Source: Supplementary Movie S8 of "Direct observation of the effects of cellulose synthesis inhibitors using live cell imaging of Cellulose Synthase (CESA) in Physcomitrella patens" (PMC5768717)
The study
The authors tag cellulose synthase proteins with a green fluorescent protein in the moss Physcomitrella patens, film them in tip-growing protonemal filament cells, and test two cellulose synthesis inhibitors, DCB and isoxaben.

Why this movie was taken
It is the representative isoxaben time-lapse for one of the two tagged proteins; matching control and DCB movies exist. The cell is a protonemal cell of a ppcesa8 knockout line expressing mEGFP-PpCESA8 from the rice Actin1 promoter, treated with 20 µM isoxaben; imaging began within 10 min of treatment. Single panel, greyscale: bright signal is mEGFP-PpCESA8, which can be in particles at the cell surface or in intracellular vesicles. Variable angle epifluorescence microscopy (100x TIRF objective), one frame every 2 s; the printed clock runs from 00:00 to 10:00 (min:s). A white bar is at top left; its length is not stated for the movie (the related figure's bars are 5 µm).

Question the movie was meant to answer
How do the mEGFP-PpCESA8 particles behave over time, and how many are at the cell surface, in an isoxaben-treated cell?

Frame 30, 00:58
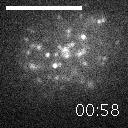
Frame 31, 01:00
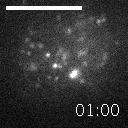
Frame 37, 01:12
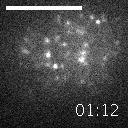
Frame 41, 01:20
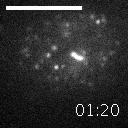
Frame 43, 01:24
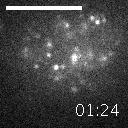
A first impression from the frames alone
A faint PpCESA8 particle separates from the lower particle at synthesis-like speed, then stalls. Seen: no neighbour is evident beside the lower particle at 00:50. By 00:58 a faint one lies about 0.3 µm away (5 µm bar assumed). By-eye spacing on the sheets grows to about 0.45 µm at 01:08-01:24 and 0.6 µm at 01:36-01:42. It then stays near 0.6-0.7 µm for minutes, with a faint spot still there at about 07:42. The lower particle moves too little to explain all of this. Known: synthesising complexes typically glide at about 0.3 µm/min. Inference: roughly 0.3 µm in 45 s, followed by arrest, is what a dim, perhaps single, complex would do if it were still synthesising when imaging began and isoxaben then stopped it. Alternatives are a vesicle budding from the lower particle and re-tethering, or unrelated spots. The notes tracked only the later, still phase, so the average of under 0.02 µm/min could hide a brief moving phase.

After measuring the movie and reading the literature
New cellulose-synthase spots shift briefly, then settle
In one isoxaben-treated moss cell a faint cellulose-synthase spot appears beside a brighter one, shifts about 0.3 µm in under a minute and then holds still for minutes; because newly appearing spots in two undrugged cells start with a shift of about the same size before gliding on, this looks more like arrival at the cell surface than an active enzyme being caught by the drug, though the cause was not tested.

The first reader saw a faint CESA8 spot separate from a bright still one, then stop. For this one spot the pixels agree. Nothing is fitted beside the bright particle at frames 22-28; a spot appears at frames 29-31 about 0.32 µm away and is tracked to frame 243. Spacing rises to 0.72 µm, then settles near 0.65-0.69 µm. The spot travels about 0.3 µm: a fast 0.16 µm step, a brief hover, then 0.165 µm at about 0.25 µm/min, and is still from frame 56. After frame 41 most of the spacing growth is the bright particle moving away. Drift and fit bias do not explain this, though an identity swap in the fast step remains possible.

Whether it was synthesising cannot be told from motion. The bright neighbour, taken as arrested, makes an excursion at 286 nm/min, and 7 of 27 older tracks make comparable ones, so synthesis-like speed over 40 s is not diagnostic.

I therefore compared newly appearing particles. Among births with little prior signal, 9 of 12 slow after their first 48 s in the isoxaben movie (p=0.016) and 16 of 19 under DCB (p=0.004), against 7 of 33 and 19 of 47 in undrugged S6 and S3. Their first shift shows no detectable difference, 0.156 and 0.149 against 0.146 and 0.141 µm, though the isoxaben-S6 interval is wide (-0.079 to +0.124 µm). What differs is the next 48 s: 0.074 and 0.053 against 0.297 and 0.193 µm.

Several results limit this. The focal spot itself fails the birth filter because of its bright neighbour. Isoxaben births after 2:30 slow in only 7 of 12 (p=0.15), and particles already present also slow under DCB (12 of 15), so slowing may depend partly on clock time. Without the filter, undrugged births move further and straighter from the start.

The best account, at about 60%, is arrival and settling, with later gliding prevented by the drug. Arabidopsis shows erratic arrival, a static phase and then gliding (PMC8745698). What is left as new is modest: age-resolved motion in moss under two inhibitors, which the paper's whole-life speeds do not show. A short productive run before arrest remains possible; straight early movers are 3 of 12 and 4 of 19 in the drugs but also 10 of 33 and 11 of 47 without. Seen: the movement. Untested: insertion, synthesis and drug causation. One movie per condition; a membrane-insertion marker with drug added during imaging would decide.

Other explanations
1. A complex that synthesises briefly and then stops, about 20%. For: middle phase at 0.245 µm/min; straightness of the focal spot (half-step cosine 0.82), which puts it with the straight minority; smooth decelerating kymographs, e.g. births f196 (S8), f91 and f197 (S7). Against: first step near 1.1 µm/min, and similar early displacement in undrugged cells, although undrugged complexes could also be synthesising then. The bright neighbour makes a 286 nm/min excursion, and 7 of 27 S8 tracks make a 40 s excursion of at least 200 nm/min after 60 s of age, so speed alone does not identify synthesis. The first reader's form, already synthesising at the surface when imaging began, has no direct support since no spot was fitted at f22-28, but the f18-21 blob leaves it open.

2. Splitting or budding from the bright particle, about 10%. For: first resolved only 0.3 µm away. Against: no intermediate is fitted at f22-28; no clear dimming of the bright one, a weak test because of saturation.

3. Local cortical shift by a passing organelle, about 10%. For: bright particle and L46 move right then left at similar times. Against: B57 stays still; faint and bright move in opposite directions at f46-55.

4. Noise, fit error, whole-field drift: excluded as the main cause.

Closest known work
PMC8745698 (opened by passage), the nearest: in Arabidopsis, CESA vesicles show erratic local movement for several seconds, a static phase of 60-90 s, then steady gliding; about 10% of events only pause and count as failed. Same: restless arrival, then stillness. Differs: species, tip-growing cell, inhibitor, a mobile phase of tens of seconds, stillness for minutes. Left as new: age-resolved motion of new particles in moss under two inhibitors, one movie each.
PMC5768717 (source, opened): same movies, average speeds only.
PMC3557698 (opened by passage): review; isoxaben clears CESA from the membrane, DCB stops it.
PMC11641006 (opened by passage): says isoxaben inhibits CESAs but not CSLDs; no arrival kinetics in passages returned.
PMC13273347 (opened by passage): an inhibitor that depletes complexes; no arrival kinetics in passages returned.
PMC5678151, PMC6161165, PMC10656550: search results only, not opened.

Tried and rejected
Whole-population age plots first suggested a drug-specific 'run then stop'. The slowing survived tighter gating, a higher threshold and the static-spot null. The drug-specific early run did not survive restriction to births with little prior signal, where undrugged S6 and S3 start with a similar shift. My earlier claim that slowing follows age at any clock time was withdrawn for isoxaben (7 of 12, p=0.15) and kept for DCB births (20 of 24), with a possible clock part. The paired p-values in a check (0.0006, 1e-7) use a longer-lived subset and are superseded by a check. Positive control: S6 tracks give median 297 nm/min against the paper's 253. In the 20 s windows of a check, drug births were nominally faster at first (342, 473 vs 300 nm/min), untested. Single-complex brightness not attempted.

